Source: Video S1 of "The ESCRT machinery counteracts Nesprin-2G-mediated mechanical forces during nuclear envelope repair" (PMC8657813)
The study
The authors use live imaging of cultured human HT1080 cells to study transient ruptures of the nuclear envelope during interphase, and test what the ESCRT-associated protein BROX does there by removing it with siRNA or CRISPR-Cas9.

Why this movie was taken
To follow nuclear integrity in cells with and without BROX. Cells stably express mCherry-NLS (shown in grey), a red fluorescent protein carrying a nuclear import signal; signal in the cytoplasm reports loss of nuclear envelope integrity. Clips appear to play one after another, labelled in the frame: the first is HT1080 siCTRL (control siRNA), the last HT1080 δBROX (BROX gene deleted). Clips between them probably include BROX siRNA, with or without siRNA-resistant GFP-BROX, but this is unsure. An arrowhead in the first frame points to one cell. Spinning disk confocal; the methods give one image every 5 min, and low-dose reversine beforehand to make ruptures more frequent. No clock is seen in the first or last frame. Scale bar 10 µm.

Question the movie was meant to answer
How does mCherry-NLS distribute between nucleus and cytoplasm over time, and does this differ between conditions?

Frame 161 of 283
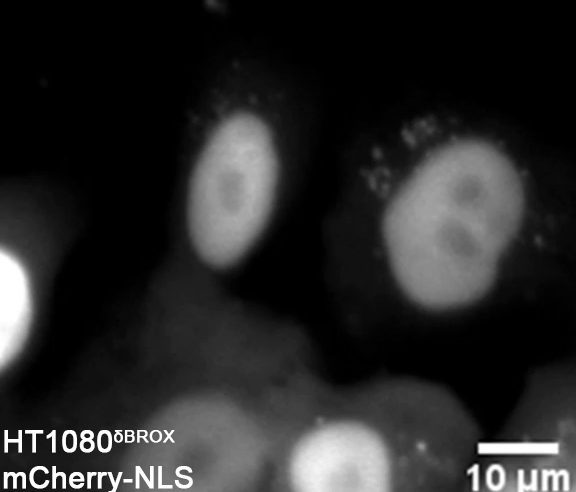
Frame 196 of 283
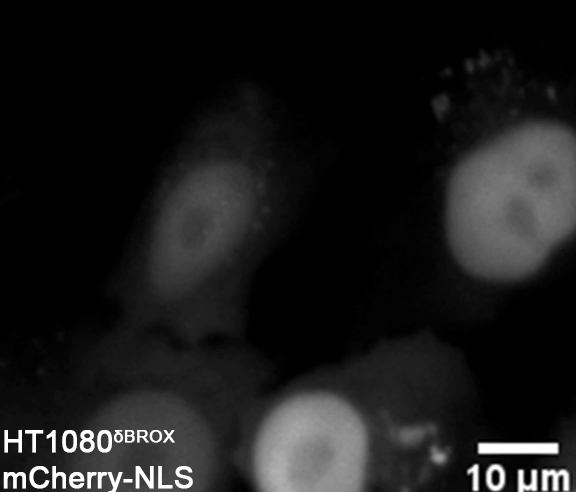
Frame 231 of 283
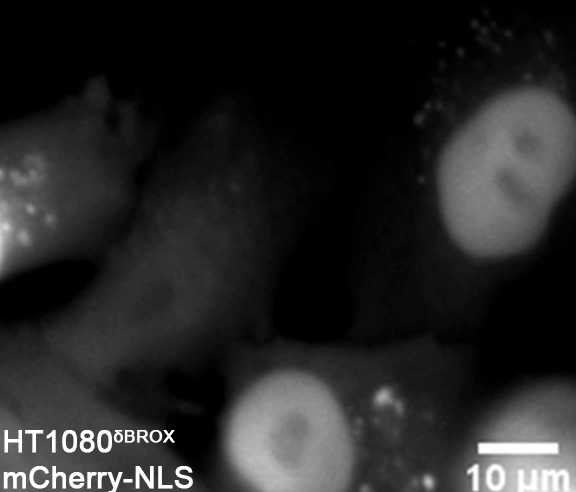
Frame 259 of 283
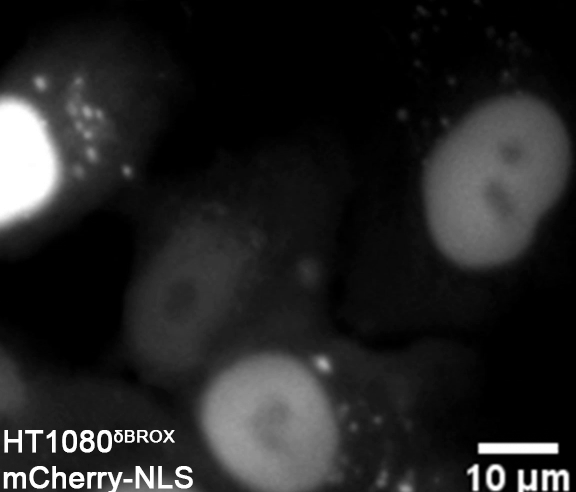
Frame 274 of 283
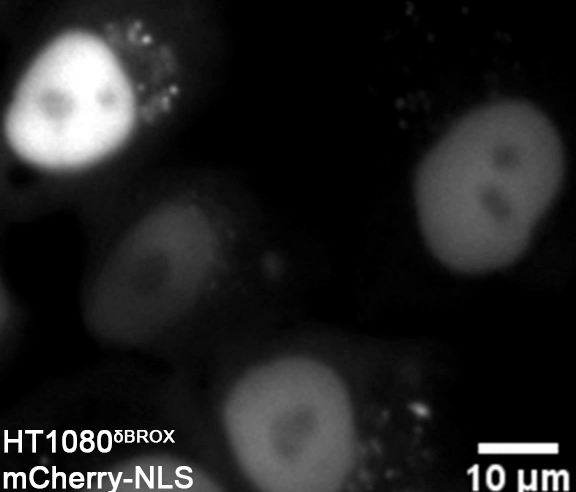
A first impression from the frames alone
Each full rupture seems to leave the nucleus at a lower level, as if reporter is lost from the cell and not only redistributed. Seen: the nucleus is bright at frame 167, less than half as bright once its edge is clear (196-221), and dimmer again at frame 274 after the second rupture, although its cytoplasm is dark by then. The intact larger neighbour dims much less. Established: if mCherry-NLS only leaks and is re-imported, a resealed nucleus should approach its earlier level, as the marked siBROX nucleus did (about 90%). Inference: some reporter may leave the usable pool at each rupture, through turnover of leaked protein, lysosomal delivery, lower synthesis or plasma membrane leakage. Partial re-import, a thicker or thinner nucleus and focus shifts could also contribute.

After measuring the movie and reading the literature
Dim nucleus after rupture: reporter still in cytoplasm
In one BROX-deleted cell the nucleus stayed dim for over five hours after its envelope broke, and in all 18 images measured after the break leaked reporter was still raised in the cytoplasm, so a dim nucleus does not show that reporter was destroyed.

When a nuclear envelope tears, a nuclear reporter spills into the cytoplasm and should be pumped back after sealing. The first reader saw that one BROX-deleted nucleus never became bright again and proposed that each full rupture removes reporter from the cell. The decisive test, a whole-cell volume sum, cannot be made: there is one optical slice and the background is clipped.

The dimming is real. The nucleus falls from about 165 to 60, climbs to 75, falls to 40 at the second full rupture and returns to about 53: lower after 2 of 2 full ruptures, but not after the 1 partial rupture, which recovers within about 45 min.

The argument for loss assumed that the cytoplasm had emptied. It had not. In 18 of 18 images measured after rupture, the nucleus-to-cytoplasm ratio is below every earlier value, at most 6.1 against at least 15.9. The intact neighbour also dims by 30-35%. A full return of nuclear brightness should therefore not be expected.

Whether the total is conserved remains open, and some measurements go against conservation. The single-slice cell sum is 15-25% down after the first rupture and 25-30% down at the end. A two-compartment total depends on the weight given to cytoplasm: at 4, the last images are back in the earlier range, though 6 of 18 fall below it; at 2.5, 17 of 18 are lower. The weight of 4 comes from assuming conservation at the first rupture, so it cannot test that step. Against loss at each rupture, the second full rupture adds no clear step (10.9, 10.4, then 11.7), while the sum falls as much between frames 264 and 279 without one. Uneven brightness inside the late nucleus points to tilt or focus.

Other cells do not show a nucleus stuck at half brightness. Four marked cells in the other clips end at about 85-107% of their earlier mean relative to a neighbour, three of them below their earlier range; two cells in mmc3 reach about 91% and over 100% after their first rupture. None of these is a BROX-deleted cell, so the pattern is unreplicated.

The best explanation, for this one cell, is incomplete return of reporter with repeated rupture and field dimming. Why return is incomplete is untested. The paper already plots the population result: BROX-deleted cells reach about 0.87 of their ratio by 40 min. Slow, recurrent or failed recovery is also known elsewhere. The finding is mostly ordinary; modest true loss is neither shown nor excluded.

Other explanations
1. Some reporter leaves the cell pool, about 15%, alone or on top of the best explanation. For: slice sum 15-25% down after the first rupture and 25-30% down at the end; k=2.5 estimate lower in 17 of 18 images; three of four other marked cells end below their earlier range. Against: no clear added step at the second full rupture (10.9 to 10.4, then 11.7); k=4 estimate back in range at the end; partial rupture recovers fully; the sum falls as much at 264-279 without a rupture. A large plasma membrane leak does not fit the retained cytoplasmic signal (inference).
2. Geometry or focus as the main cause, about 13%. For: two-fold unevenness within the nucleus and neighbour jumps of 78 to 88 between frames 276 and 279. Against: N/C is low in 18 of 18 images.
3. Bleaching alone, under 2%: the neighbour loses about a third, the marked nucleus about two thirds.

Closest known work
Nearest: PMC8657813 (opened, source): same cells, incomplete N/C recovery without BROX. Left as new: only absolute levels in one cell, which do not establish loss.
PMC4962089 (opened, passages): repeated ruptures in LMNA-knockout MEFs with mCherry-NLS; recovery depends on severity and CHMP4B; kinetics taken only from fully restored events; warns that focus lowers nuclear signal. No total-reporter claim found in the passages read.
PMC11329780 (opened, passages): polyQ nuclei that never regain RFP-NLS, read as failed resealing; different cause.
PMC9458464 (opened, passages): repeated ruptures with GFP-NLS traces in progeria cells; different gene.
PMC11445188 (opened, passages): laser rupture method, not informative here.
PMC13761373 (abstract only): blebs lead to multiple ruptures.

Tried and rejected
Automatic nucleolus tracking drifted, so hand patches were used as a check. Nuclear masks failed at 174-176 (they caught the arrowhead, which also adds to the cell sum) and merged with cytoplasm at 228; those nuclear values are unused. The cytoplasm value at 203 includes a patch touching the nucleus. The neighbour is partly cut off around 194-226, so only its median is the reference, and it is a single cell. siCTRL ratios had no background subtraction. The lower BROX-deleted neighbour loses nuclear signal at about 278, too near the end to follow. Of the searches made, none returned a paper reporting loss of total reporter per rupture.

